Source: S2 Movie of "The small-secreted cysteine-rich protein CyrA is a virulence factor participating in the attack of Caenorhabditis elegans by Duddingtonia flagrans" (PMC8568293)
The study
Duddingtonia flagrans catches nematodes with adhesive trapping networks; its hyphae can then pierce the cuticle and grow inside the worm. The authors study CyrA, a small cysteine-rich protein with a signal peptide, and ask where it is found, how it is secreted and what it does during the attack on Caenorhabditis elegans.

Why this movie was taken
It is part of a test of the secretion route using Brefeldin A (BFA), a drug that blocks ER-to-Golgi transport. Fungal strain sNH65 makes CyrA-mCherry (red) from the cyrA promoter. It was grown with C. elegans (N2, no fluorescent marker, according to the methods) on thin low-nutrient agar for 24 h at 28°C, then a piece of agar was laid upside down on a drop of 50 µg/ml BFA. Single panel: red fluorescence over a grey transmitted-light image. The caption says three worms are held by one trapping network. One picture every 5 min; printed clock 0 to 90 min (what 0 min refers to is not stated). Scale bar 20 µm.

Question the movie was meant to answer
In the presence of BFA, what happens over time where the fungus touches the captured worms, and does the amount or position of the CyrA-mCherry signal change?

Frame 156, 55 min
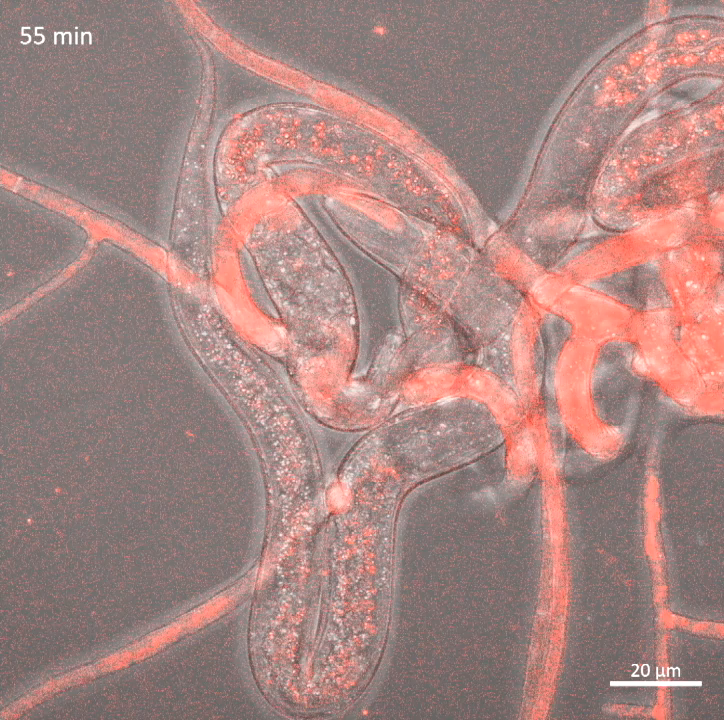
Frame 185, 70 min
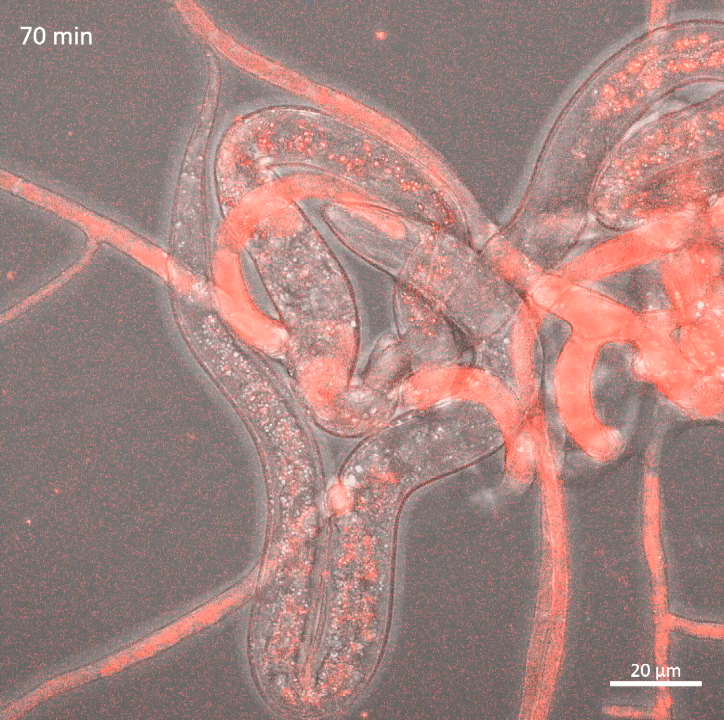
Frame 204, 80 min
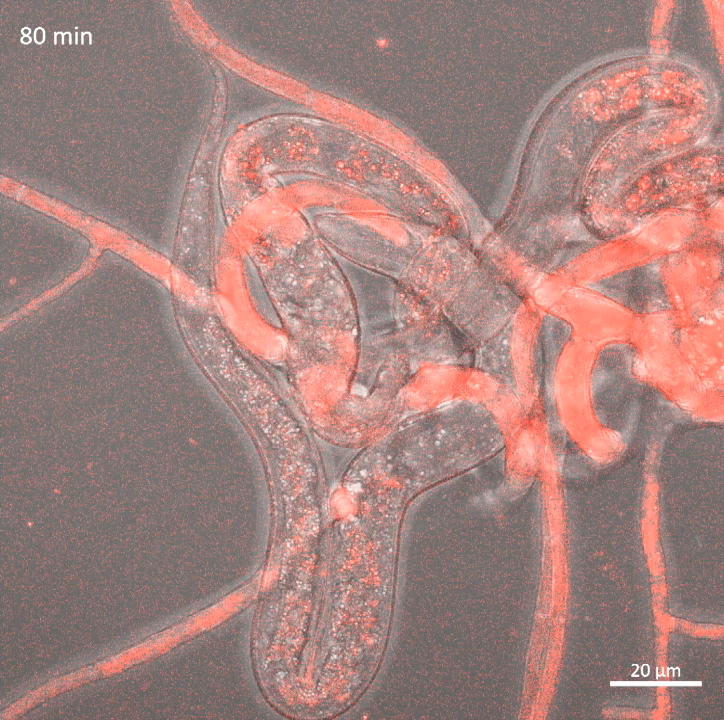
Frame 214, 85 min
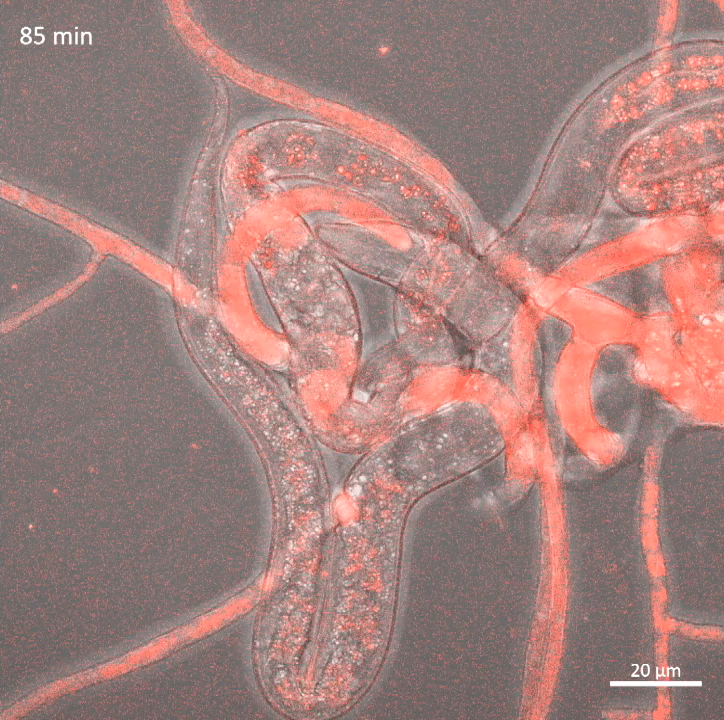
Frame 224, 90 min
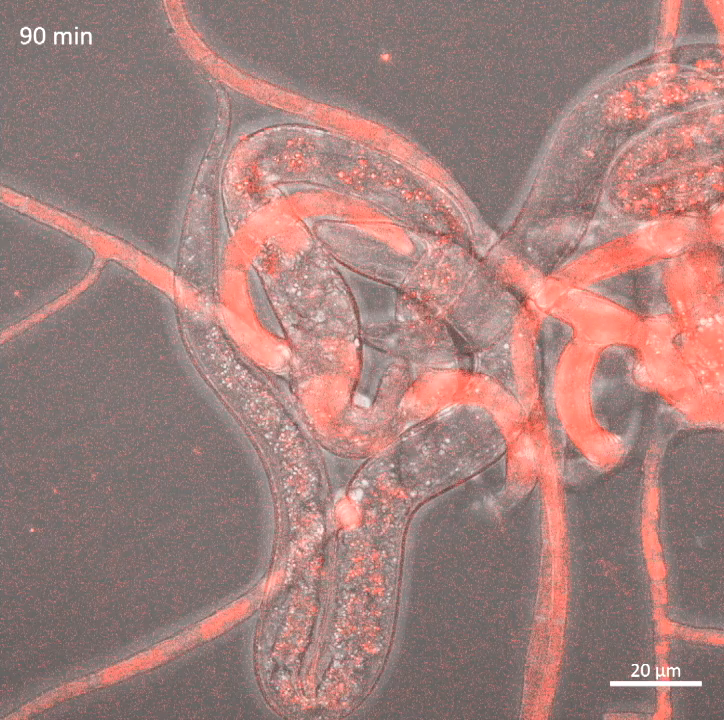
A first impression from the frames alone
Label fills a paler, flat-fronted zone across the worm rather than a tube or branch. Seen: the late labelled region has two parts, a bright rounded bulb and a paler, fairly even zone beyond it. By 70 to 80 min this zone seems to end in a nearly straight edge across much of the worm's width. It shows no hypha-like walls or growing tip. Established: trophic hyphae are tubes with tip growth, whereas protein released into a worm would fill a host cell or body compartment up to its border. Inference: some CyrA-mCherry, or mCherry cleaved from it, may be inside a nematode cell or tissue compartment, despite BFA. The notes measure the area but do not use the shape or two brightness levels to separate growth from release. A flattened fungal bulb pressed against gut could give the same edge.

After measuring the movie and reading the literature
Pale label patch may be a curled branch
In one trapped worm, the pale, straight-edged red patch beside the fungal bulb is mostly outlined by a curved band about 4 micrometres wide that grew out of the bulb at the usual speed of invading fungal threads, so a curled fungal branch is a better guess than a worm cell filling with fungal protein, though no fungal wall could be seen.

What cannot be tested comes first: there is no raw red channel, z-stack, wall marker or second BFA movie, so fungus and filled host tissue cannot be told apart for certain. All that follows concerns one site in one worm.

These fungi enter a worm, swell into a bulb and send out feeding hyphae. The question was whether a pale, straight-edged red zone beside the bulb is such growth or fungal protein filling a worm compartment.

The zone exists, but its description changes. After registration and averaging, the late picture is a bright bulb with two bands. One follows the inner wall and hooks across the worm; the other follows the outer wall. The straight front is the crosswise part of the hook. The band is 3.3-4.8 µm wide over most of its length, and is brighter than the core behind it by more than two standard errors at 4 of 10 late times. It begins at 5-10 min, far earlier than stated. It extends at 0.7 µm/min for 15 min, then slows strongly while its brightness rises by about 60%.

That speed and the bulb size match published values for invasive hyphae in a related species. The same kind of measurement follows a dim hypha in S4, roughly 0.9 µm/min, which the paper outlines as trophic hypha in Fig 5F. I therefore favour a curled fungal branch, at about 0.6.

Several results count against this. No wall is resolved, although none is resolved round the bulb either. The dip between band and core is missing at some times. The left third of the core brightens, from 3.9 to 16.0 units above the limb beyond. In untreated S3, fairly even label lies on both sides of the ring-like bulb, so even label outside a bulb can occur, from release or from hyphae. I leave about one chance in five for a filled host compartment. The limb beyond the front also brightens slightly (22.5 to 34.0) while a neighbouring worm does not; autofluorescence or defocus could explain it.

The paper shows this field in Fig 4F with a darker red display and captions the movie as showing no entry site, bulb or accumulation. The brighter overlay shows a rounded labelled body from 0 min whose label rises by at least a third. If it is a bulb, entry preceded the recording. This does not refute a secretion block: label looks filled-in and lacks the normal bright rim. The cause of the slowing is untested.

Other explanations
1. CyrA-mCherry, or mCherry cleaved from it, filling a worm cell or compartment: 0.22. For: rising brightness behind a nearly fixed border, core fill from +3.9 to +16, no walls. Also, in S3 without BFA, label outside the ring-like bulb is broad and fairly level on both sides (at 60 min 22-38 on one side and 16-29 on the other), so even label outside a bulb does occur, from release or from hyphae. Against: a band of similar width joined to the bulb, hyphal speed, a dip at 4 of 10 times; S3 has no such internal straight front.
2. Trap hypha above or below the worm, or a bulb pressed against gut: 0.12. For: projection image, trap-arm tip adjacent. Against: bands follow the inside of the cuticle and emerge from the bulb.
3. Display, drift or gain artefact: 0.03. Agar and the upper gut do not rise in parallel; drift was removed.
Overlapping, not exclusive: weak release into the rest of the infected worm, about 0.2. The limb beyond the front rises from 22.5 to 34.0 while a neighbouring worm stays at 24.4. Autofluorescence, defocus or gut granules could do this; no unlabelled-strain control.

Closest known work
Nearest: PMC13679648 (opened at passages), A. oligospora: bulbs of about 82 µm2 switch to multipolar growth and give several invasive hyphae at about 0.7 µm/min. Same geometry and speed; different species, no BFA, no CyrA. Left as new: only that such a bulb-and-branch pattern with filled-in CyrA-mCherry label appears in 1 BFA-treated worm that the source captions as not entered.
PMC8568293 (source, opened): same field, no mention of the zone.
PMC11237121 (opened at passages): CyrA at the bulb used as penetration marker; NipA not visible inside the worm.
PMC12377627 (opened at passages): TrsA-GFP in vesicle-like structures in trophic hyphae.
PMC5601276 (opened at passages): oomycete effector delivered to plant cells despite BFA; precedent for the first reader's idea, not evidence here.

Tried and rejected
Width-averaged profile: gives an apparent shelf of about 65 at 90 min; separate columns show it mixes band and core. Sigmoid fits on the left third: unstable. Single-row hook width (18-19 px): replaced by widths at several positions, which vary more. 'Complete stop' of the hook: dropped after the threshold sweep. My earlier description of S3 label as graded: corrected, it is fairly level on each side. Crescent length: the drawn path saturates at 72 px, so no stall is claimed. Straight-limb rise (23 to 68): trap arm drifts in. Loop-worm limb: the worm moves. Wall search in green channel and Fig 4F: indecisive.

